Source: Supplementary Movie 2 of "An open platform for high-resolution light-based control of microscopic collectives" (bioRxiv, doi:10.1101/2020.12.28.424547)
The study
The authors build a low-cost device (the DOME) that images moving microagents, tracks them and projects light patterns back onto them in a closed loop. They test it with living colonies of the alga Volvox (350–500 µm across; commercial supply, strain not stated), swimming in a small well 1.5 mm deep.

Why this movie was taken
It tests light-based communication with two signals at once. The colours are projected light, not fluorescent markers. Red: uniform dim background light, colony carrying no signal. Green: signal A. Blue: signal B. Cyan: mixed state, A+B. Signals start on chosen "seed" colonies; software can pass a signal to another colony that comes physically close. The colonies themselves are unaware of this rule. Single panel, no printed clock or scale bar. The usual camera setting gives about 0.25 s per frame, but the movie's timing and magnification are not stated (probably the 9X setup). Tracking can confuse colonies that collide.

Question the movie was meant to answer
What happens to the two signals across the population over time, and which colonies carry which signal?

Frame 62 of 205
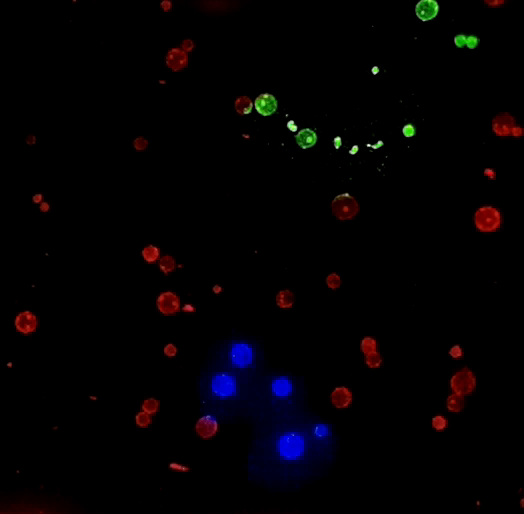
Each Volvox colony is a hollow-looking sphere of small biflagellate cells held in a shared extracellular matrix. Their coordinated beating rolls and drives the colony forward, and reproductive cells or daughter colonies grow inside; the bright spots within several large spheres are probably these. The wide size range probably mixes mature and young colonies, with some fragments.

The experiment adds an artificial layer: software marks colonies with projected light and passes signal A or B between them when they come close. Swimming brings about the encounters, but no molecule need pass between colonies. In other work, changes in light make Volvox cells alter the rate and direction of flagellar beating (PMC2920248), probably more for green and blue light than for red, so the signals could also alter the swimming that spreads them.

Both signals have grown from very few carriers. Every colony is unlit at first; at frame 5, A marks one small colony and B two neighbours, so most of today's carriers were tagged through encounters. The signals still occupy separate groups. Signal A lights several spheres and small bodies in the upper part of the well, and signal B lights five below. Most colonies between and around them carry neither, and none clearly shows the mixed A+B state. Two colonies beside the A group and one beside B are lit only along the facing edge, so they probably catch spilled light rather than carry a signal, as may the small bodies near A.

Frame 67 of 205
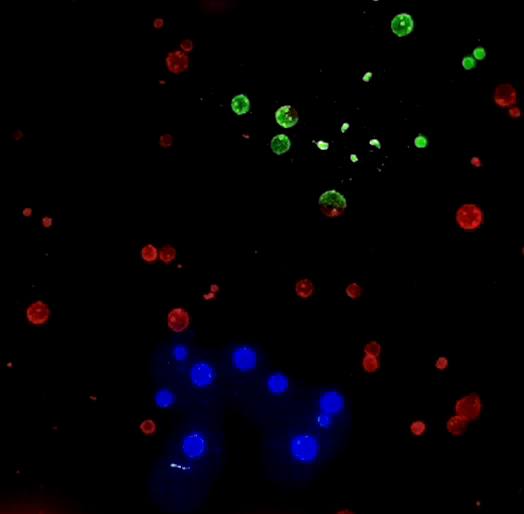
Signal B is spreading through colony encounters, and swimming sets where it goes. It rises from five to nine colonies in steps: the edge-lit neighbour becomes fully lit first, then a large colony beside the lower pair. Last come two small colonies, which drift toward a B carrier as it moves about a body width toward them. Each step adds carriers that can pass B on. A rod-shaped body that does not move is also tagged when a new carrier nears it; it is probably debris, so the rule needs only proximity, not a living swimmer.

Signal A gains probably one colony, the earlier edge-lit neighbour. Another large colony is now half lit, but the light may still be spill, since projected spots extend well beyond their carriers. The unlit leading side of a swimming A carrier suggests the projection lags behind it.

The groups remain apart, and no colony shows A+B. Any effect of the light on flagellar beating cannot be separated from ordinary drift here.

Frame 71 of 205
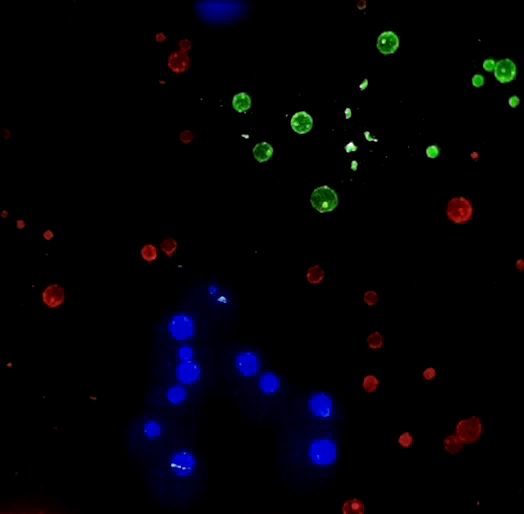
Both signals now move in chains, with fresh carriers handing them on. B lights a large unlit colony bordering the group first. Next come the small colony and fragment just beyond it, and a separate small colony on the group's outer side. A colony swims up to a pair of A carriers and lights, then its small companion does. The half-lit colony from the last note is now fully lit, so it carries A.

Swimming also brings colonies over one another. As a small B colony slides across a large one, most of the large colony briefly loses its light, then regains it as their outlines merge. Tracking probably confused the two, rather than either colony responding. In that same frame, B appears at the well's far edge, where no colony is visible and no carrier is near. This is probably a false or swapped identity, not transmission.

The rod stays put while a B carrier swims over it, supporting debris. B's frontier has edged toward A, but no colony shows A+B.

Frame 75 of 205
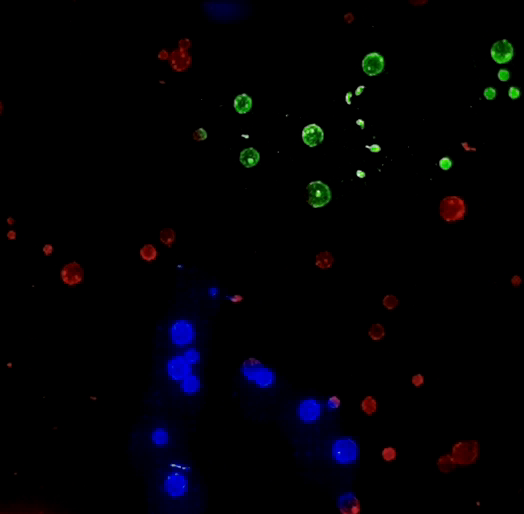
Spread slows in this interval because carriers mostly meet carriers. Three B colonies draw together and two others slide into overlap, contacts that bring B to no new colony. Hydrodynamic attraction, known between Volvox swimming near surfaces, might hold such groups together, but chance crossings explain them too. Colonies also pass over one another and separate, as a small B colony and a small A colony each do with a large partner, probably at different depths in the well.

Each group gains one possible carrier. A colony swimming toward the A group and another at B's outer margin are lit only on the side facing the carriers, so spill remains possible.

Carriers can also lose light: a small A colony goes dark briefly, then recovers, and the fragment at B's tip is mostly unlit as it moves away. Lagging projection or lost tracking fits better than a living response. The colony-free B patch fades, supporting a false identity. No colony shows A+B.

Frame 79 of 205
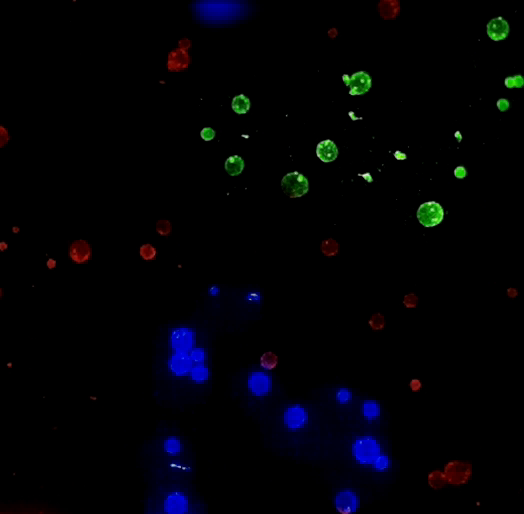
Spread picks up again as swimming brings carriers to the edges of both groups. A large B colony advances most of a body width toward unlit neighbours, and in one step two of them light while a large half-lit colony at that margin fills, so its partial light was the start of tagging. In the same step a small B colony relights: it had gone almost unlit after parting from the large colony it crossed, so it is an old carrier recovering, not a recruit. On A's side, a small carrier swims toward an elongate fragment and a large colony. The fragment lights first, then the colony. The half-lit colony at A's other margin is now fully lit.

The overlapping B pair separates, and the smaller colony leaves almost unlit. Tracking probably merged their outlines and returned B to only one, so crossings can erase a signal as well as pass it on. A small B colony near the fragment also goes dark for one frame, then recovers.

The colony-free B patch has brightened again, so its earlier fading was weak evidence for a false identity. Unlit colonies still separate the groups, and none shows A+B.

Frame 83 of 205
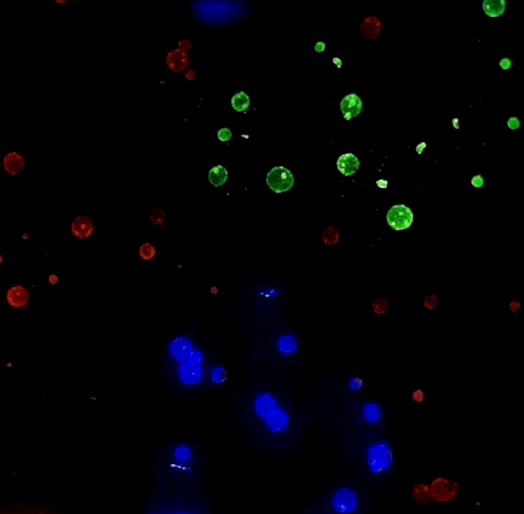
Swimming carries signals outward, but tracking now adds and removes carriers at almost equal rates. Signal A makes one clear gain: a fragment separates from a large A colony and travels toward a small unlit colony, which lights as they draw near. A fragment probably keeps some beating flagella, though drift could also move it.

The colony left almost unlit after last interval's overlap regains B, so that crossing interrupted the signal rather than erasing it for good. It relights while moving away from its large partner, which suggests delayed tagging or a recovered identity. The small B colony near the fragment goes dark and stays essentially unlit without any crossing, perhaps because tracking of so small a body fails.

Two large B colonies meet without recruiting anyone, and departing small ones outrun their projected spots. One large B colony and one small A colony swim out of view. Unlit colonies still separate the groups, and none shows A+B.

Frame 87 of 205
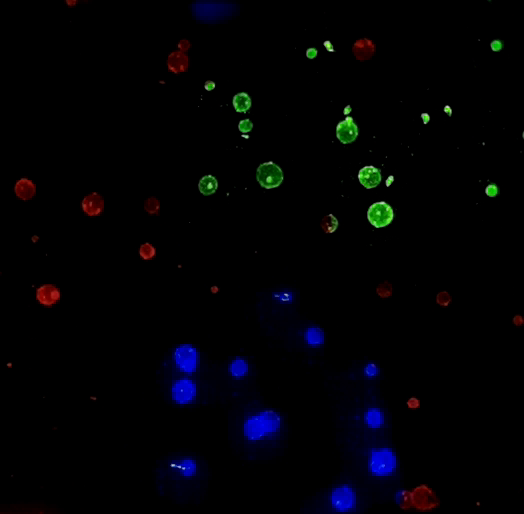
Signal A gains one carrier because a small unlit colony leaves its large unlit companion and swims toward an A carrier. It lights partly, then almost fully. On A's inner margin, a large carrier approaches an unlit colony, whose facing half then lights; this may be tagging or spill.

Signal B makes only a possible gain. An unlit pair moves toward B carriers, and the smaller member lights along its leading edge. Projection lag would light the trailing side instead, so this is probably spill or the start of tagging. At B's other margin, a small colony falls mostly dark as it moves away, then relights fully, consistent with delayed tracking.

Two B colonies swing around or across each other; paired orbiting is known in Volvox, but crossing at different depths fits too. A large A colony moves off, leaving two fragments behind that it probably swam over rather than shed. Two unlit colonies also overlap without lighting, as expected if contact only relays an existing signal. None shows A+B.

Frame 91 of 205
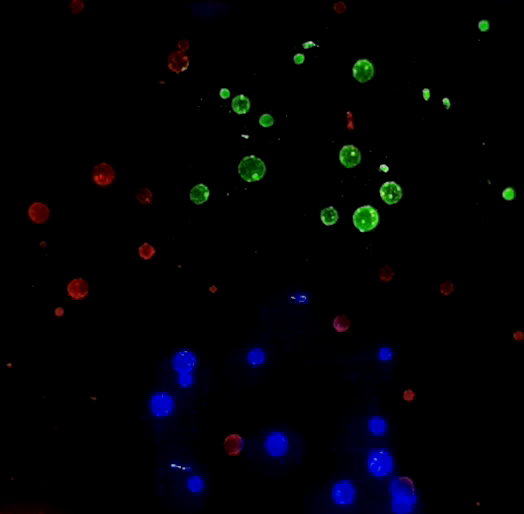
Signal A advances because swimming brings an unlit colony to its outer edge. A large colony moves inward toward two lit fragments and lights almost wholly within one step. The fragments then lie end to end and lose A together, probably because tracking merged them into a new, unmarked object. The half-lit colony on A's inner margin has filled in gradually, so it was tagged. Another large colony, beside a small unlit partner, lights on one side for two frames and then mostly fades, so it is not a secure gain.

B gains and loses about equally. The unlit pair at its outer margin draws together, overlaps and lights almost completely, confirming transfer there. Meanwhile, one member of the separated crossing pair abruptly loses B, as does a smaller swimmer nearing the gap between groups. That swimmer had not just crossed a partner, so lost tracking is likely. Its dim, mixed tint is background plus residual B light, not A+B, which no colony shows.

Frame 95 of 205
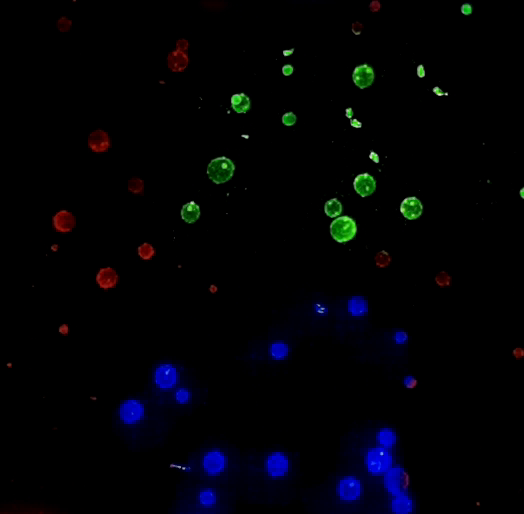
Signal B recovers its recent losses, and swimming carries it closer to A. The large colony that abruptly lost B relights in one step beside a B neighbour, and the swimmer at the gap relights a frame later near a lit fragment. Either could have been tagged again or had its identity restored, but such quick recovery supports tracking failure over a living response. The swimmer keeps advancing, leaving open water of roughly two large-colony diameters between it and the nearest fully lit A carrier. The outer B pair now separates with both members lit, though one keeps an unlit rim, so both carry B.

One gain may be starting: a small B colony and an unlit one converge, and the unlit one's facing half gradually lights, still possibly spill.

The A fragments relight while touching, then part with both lit, consistent with a merged identity being retagged. A small A colony slides over its large partner without signal loss. The partly lit A candidate has faded completely, so that was spill. No colony shows A+B.

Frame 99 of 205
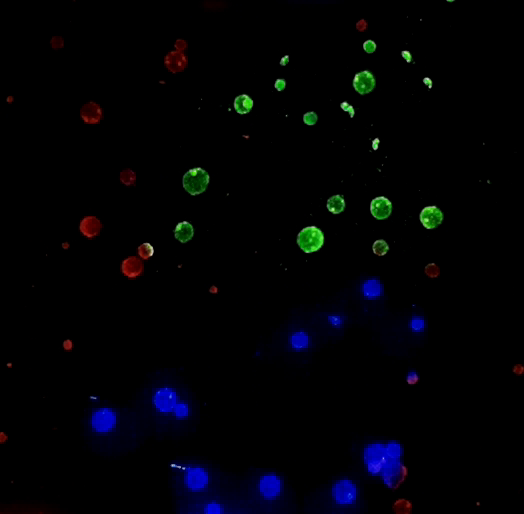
Swimming has nearly closed the gap between the signals. A large A carrier moves inward as the small edge-lit colony at A's inner margin swims outward to meet it; that colony lights in one step and stays mostly lit. It now lies about one large-colony diameter from the leading B swimmer, which is still advancing, so mixing could soon follow, but no colony shows A+B.

Elsewhere, a small colony fills with A as it swims toward a large carrier. At A's other flank, a carrier approaches a small unlit colony, whose facing half lights in the last frame, possibly only spill.

B also reaches an immobile, probably nonliving sliver as a carrier nears, while a similar sliver loses A after its neighbour swims off. The lowest member of B's outer cluster abruptly becomes unlit as its neighbours bunch together. It is the smaller of the separating pair and had been fully lit for six frames, so it probably did carry B and lost it when the neighbouring outlines merged. The half-lit B candidate stays half lit though its partner moves away, which favours tagging over spill.

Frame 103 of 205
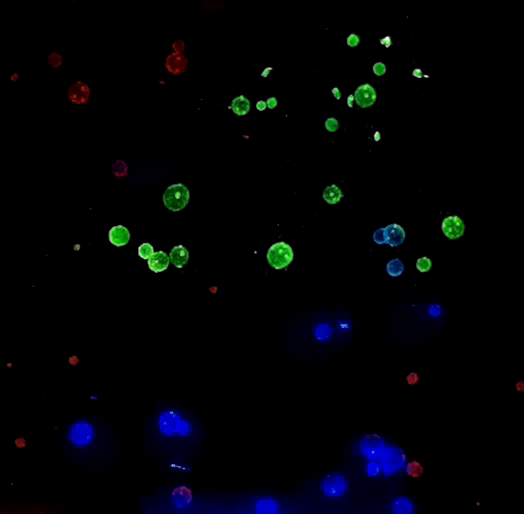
Swimming has closed the gap, and the first mixed A+B carriers appear. The leading B swimmer approaches A's inner margin and abruptly shows mostly A with a mixed-coloured part. One frame later it is fully A+B, as are a small and a large A colony that are sliding together just beyond it. All three stay mixed, so signals evidently add rather than replace each other. Since A carriers could now receive B in turn, the mixed state could spread in both directions.

Signal A also gains ground. The half-lit small colony fills as its large partner lights, a neighbouring large colony follows, and at the outer edge a small swimmer moving inward lights. The small colony at A's inner flank fills too, so it was tagged.

A touching B cluster goes dark together for two frames, then mostly relights, probably a merged outline; one small member leaves without B, while the smaller of the earlier separating pair, dark since the last interval, regains it. The half-lit B candidate is now unlit, so my tagging reading was probably wrong.

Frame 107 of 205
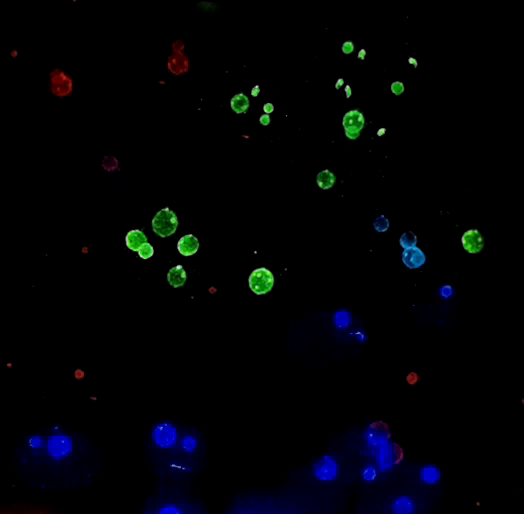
The mixed state takes another carrier because swimming keeps the first three A+B colonies beside an A colony. As they shift toward it, the small A carrier turns A+B in one step and stays mixed, so four now carry both signals. B can therefore be passed deeper into the A population, as the last note anticipated. The four then slide over and past each other without losing either signal. A large A colony nearby swims off unchanged, and a small B swimmer advances to little more than one large-colony diameter away but remains B only.

B mostly recovers old carriers rather than adding new ones. A half-lit carrier at its lower margin fills again, and the small member that left the crowded cluster unlit regains B close by. The one new gain is on the opposite side, where a small colony and a large carrier swim together before the small one lights. Inside the cluster, one large and one small member go dark; the small recovers and the large only partly, again probably tracking failure.

Group A makes no secure gain, as its carriers mostly cross one another. Two distant unlit colonies overlap without lighting.

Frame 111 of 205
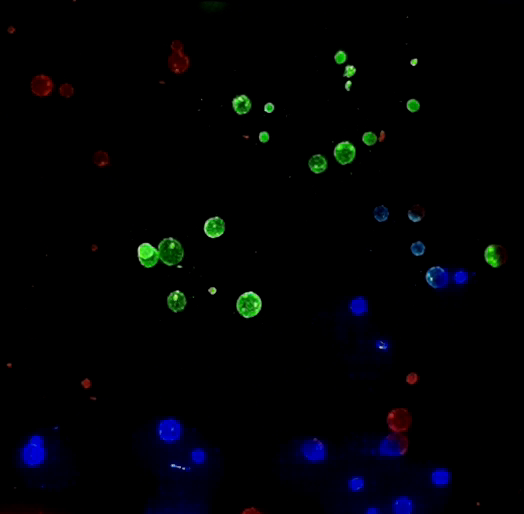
The mixed group breaks up as its colonies swim apart, so signals A and B meet the B population without spreading further. The large A+B carrier travels toward the leading B swimmer until they almost touch. It turns entirely B for one frame, then regains A+B except on the side facing the swimmer, which stays B only. The three small mixed colonies also flicker: two go dark and recover, one only partly, and a third dims for a frame. Such brief losses as overlapping outlines separate fit swapped identities better than any response by the algae.

Signal A gains one carrier: a small round body that does not move lights gradually between two large A colonies, again showing that the rule does not require a swimmer. It carried B earlier and lost it, yet now shows A alone, so a lost signal leaves no trace. A also loses one, as a fragment goes dark while a small A colony leaves its large partner and approaches it.

In the crowded B cluster, a large colony swims out unlit. It had carried B before the outlines merged, so merging probably cost it the signal, and its later partial light may have been spill from neighbours. The distant unlit pair separates, still unmarked.

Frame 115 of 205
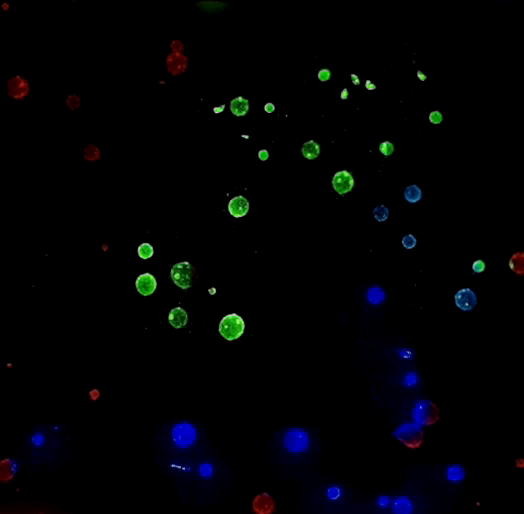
Swimming brings the leading B swimmer together with both the large A+B carrier and an A colony, and the mixed state probably gains a fifth member. The large carrier turns wholly B, then partly A, before recovering A+B. Meanwhile the swimmer switches abruptly from B to A, and its edge is A+B by the end. As it lies near a plain A colony, tracking may have swapped identities before the signals combined. The three small mixed colonies recover and hold A+B.

Signal B passes along a chain, but mostly back to former carriers. A lit fragment nears a small unlit colony, which flickers and then lights fully. In the same frame, two large colonies that lost B in the crowded cluster light on their trailing sides, as expected if projection lags behind retagged swimmers. At B's outer cluster, an overlapping pair separates; the small member flickers but keeps B, while the large one leaves mostly unlit.

Group A regains a fragment that touches a small carrier, and the immobile sliver relights. An overlapping A pair parts with both lit.

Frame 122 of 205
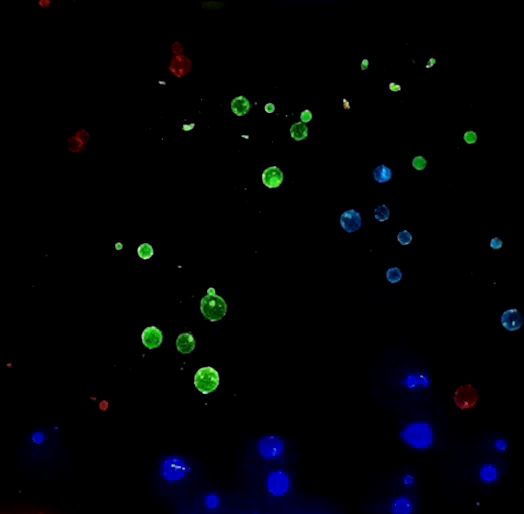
Swimming turns the meeting zone into a mixing front, and the A+B group grows from about five to seven colonies plus a fragment. The fifth member, the former B swimmer, fills to A+B and stays so. A large A colony moves toward the small mixed colonies while a B colony approaches from the other side, and both switch within two frames, so mixing now spreads into both populations. A fragment separating from an A colony turns A+B, then overlaps a mixed colony. That A colony passes close by yet stays A only, so proximity does not always transfer. The large mixed carrier goes mostly dark twice, for a frame each time, and recovers.

B gains a large colony swimming up to a carrier and a small one at its outer margin. Of the two half-lit colonies, one fills but the other leaves unlit, so I was wrong to treat both as tagged.

A gains one small colony. A large A carrier goes dark for one frame, then slides past the stationary small body, with both ending lit.

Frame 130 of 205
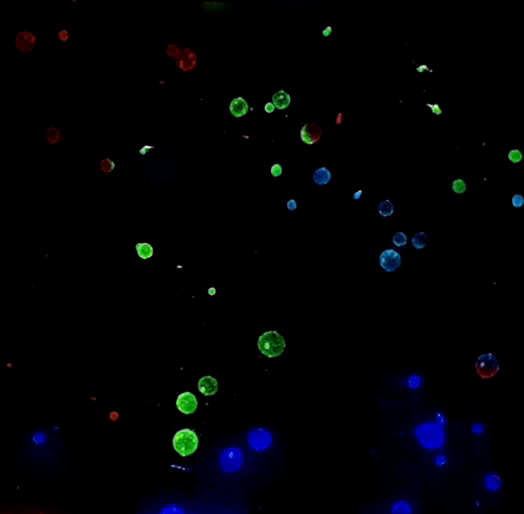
Swimming disperses the A+B colonies, so mixing advances by only one colony while a second meeting zone takes shape. A small A colony slides out from a large A partner and turns A+B as a mixed swimmer approaches. The partner and another small A colony pass comparably close but stay A, so transfer is again selective. A large mixed colony leaves view, keeping the visible count at seven plus a fragment, which parts from its carrier still A+B. Another large carrier loses most of its light for one frame, then recovers.

Lower in the well, three A carriers travel together toward two large B colonies, which swing around or across each other as they approach. Slightly less than one large-colony diameter of open water now separates the nearest A and B carriers, and none has mixed.

A large unlit colony leaving the B population gains B on its leading half. No carrier lies on that side, so simple spill or lag fits poorly; tagging is possible but unconfirmed. At A's far margin, an unlit pair separates, and one member lights only along the edge facing a fragment. Another fragment loses A and stays unlit.

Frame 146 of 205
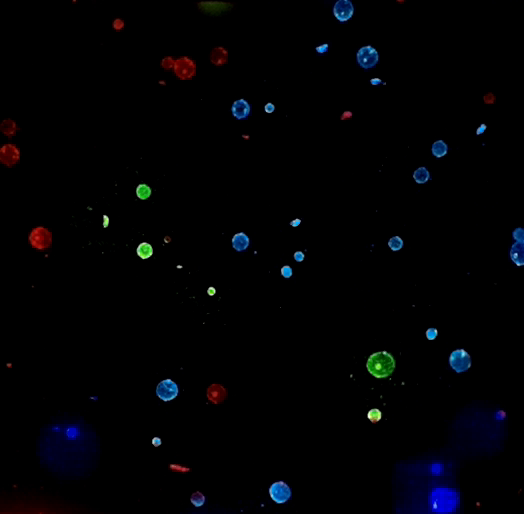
The A+B state now sweeps through both meeting zones, because the colonies already lay close enough to relay signals in chains. Within three frames, the three lower A carriers and both facing B colonies become A+B, as do the upper A cluster and its half-lit neighbour. Mixed colonies rise from seven to about seventeen, plus four fragments. An unlit colony entering from the upper edge gains A on one side, then A+B; a small B colony mixes as a mixed carrier approaches.

Single signals persist where colonies are isolated. Two nearly motionless colonies keep A, and the lower B group stays B. A large swimming A carrier turns mostly A+B for about two frames beside a small mixed colony, then shows A alone again, so a mixed state can be undone; it also passes A to a small colony approaching it. The edge-lit colony at A's far margin fills, so it was tagged.

Mixing can also be lost outright: one large colony goes dark as it leaves the upper cluster, and one of a crossing pair does after separating, probably tracking failures. The half-lit colony leaving B is now unlit, so tagging there was not secure.

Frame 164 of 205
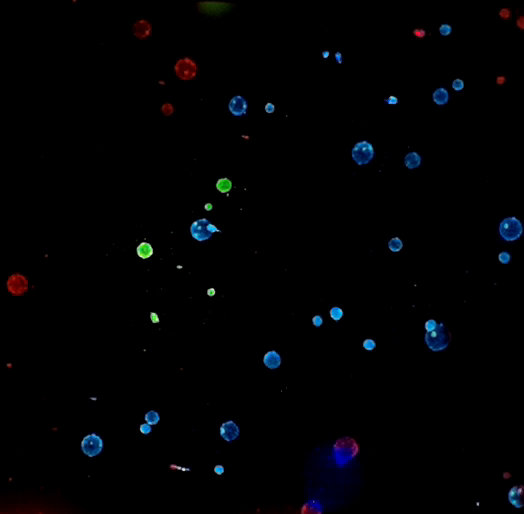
The A+B state becomes the majority as swimming brings most remaining single-signal carriers to mixed ones; mixed colonies rise from about seventeen to about twenty-three. Two earlier carriers recover first: the large crossing-pair member that went dark regains A+B at once, and the half-lit colony at the lower edge fills again. The small B colony lower in the well then mixes as a large mixed carrier swims toward it.

The isolated large A swimmer mixes gradually on nearing a small A+B colony, and its small A companion mixes after joining two others. Another large unlit colony first gains A from the stationary group, swims through it, then turns A+B while overlapping a mixed fragment, so one colony can collect the signals in sequence.

Four small A colonies and a fragment stay A. B alone remains on two lower colonies, one lit only on its trailing side, which suggests projection lag. Upper unlit colonies cross without carriers and stay unlit.

A bright internal spot shifts position within one mixed colony, probably a reproductive body carried round as it rolls.

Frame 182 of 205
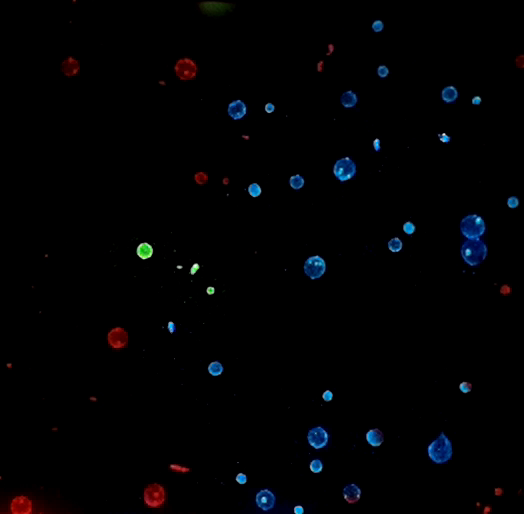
The A+B state nears takeover because mixed swimmers reach nearly all remaining single-signal carriers; mixed colonies rise from about twenty-three to about twenty-seven. Two A colonies beside the stationary group mix first, and an A fragment follows as a mixed colony swims up to it. A small mixed swimmer approaches the last B carrier, which becomes A+B, so no colony now carries B alone. The other B colony had already gone unlit, then turned directly A+B as a mixed carrier neared. Two colonies entering at the lower edge light after it in a chain, so carriers pass both signals on together.

Signals are still lost: a large colony goes dark on parting from a small partner, then relights, while two upper fragments touch and end unlit. Another mixed fragment goes dark, drifts to the stationary A group and regains A alone, showing that a lost signal is replaced by whatever the nearest carriers hold. Two nearly motionless colonies keep A, probably because no mixed swimmer comes close enough.

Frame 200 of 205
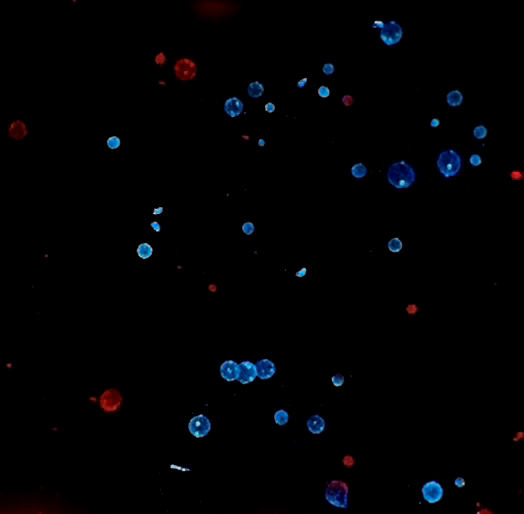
The A+B state completes its takeover: no visible colony carries A or B alone. The two nearly motionless A colonies convert only when a mixed fragment passes, the small one first, then the large one together with the neighbouring A fragment, so lack of contact had indeed protected them. The small colony then goes unlit without moving.

Unlit colonies gain both signals together. A small colony and its companion light as a mixed swimmer arrives. A large colony half lights and fades, then lights fully when it swims into a mixed pair. Yet the mixed count stays near twenty-seven, because colonies leave view and others lose light when outlines merge, as one large lower colony does on parting from its partner before partly relighting.

Two large mixed colonies stay together, swing about each other by roughly a quarter turn, then separate. Hydrodynamic pairing could explain this, but so could slow passing; their bright internal bodies shift as they roll.

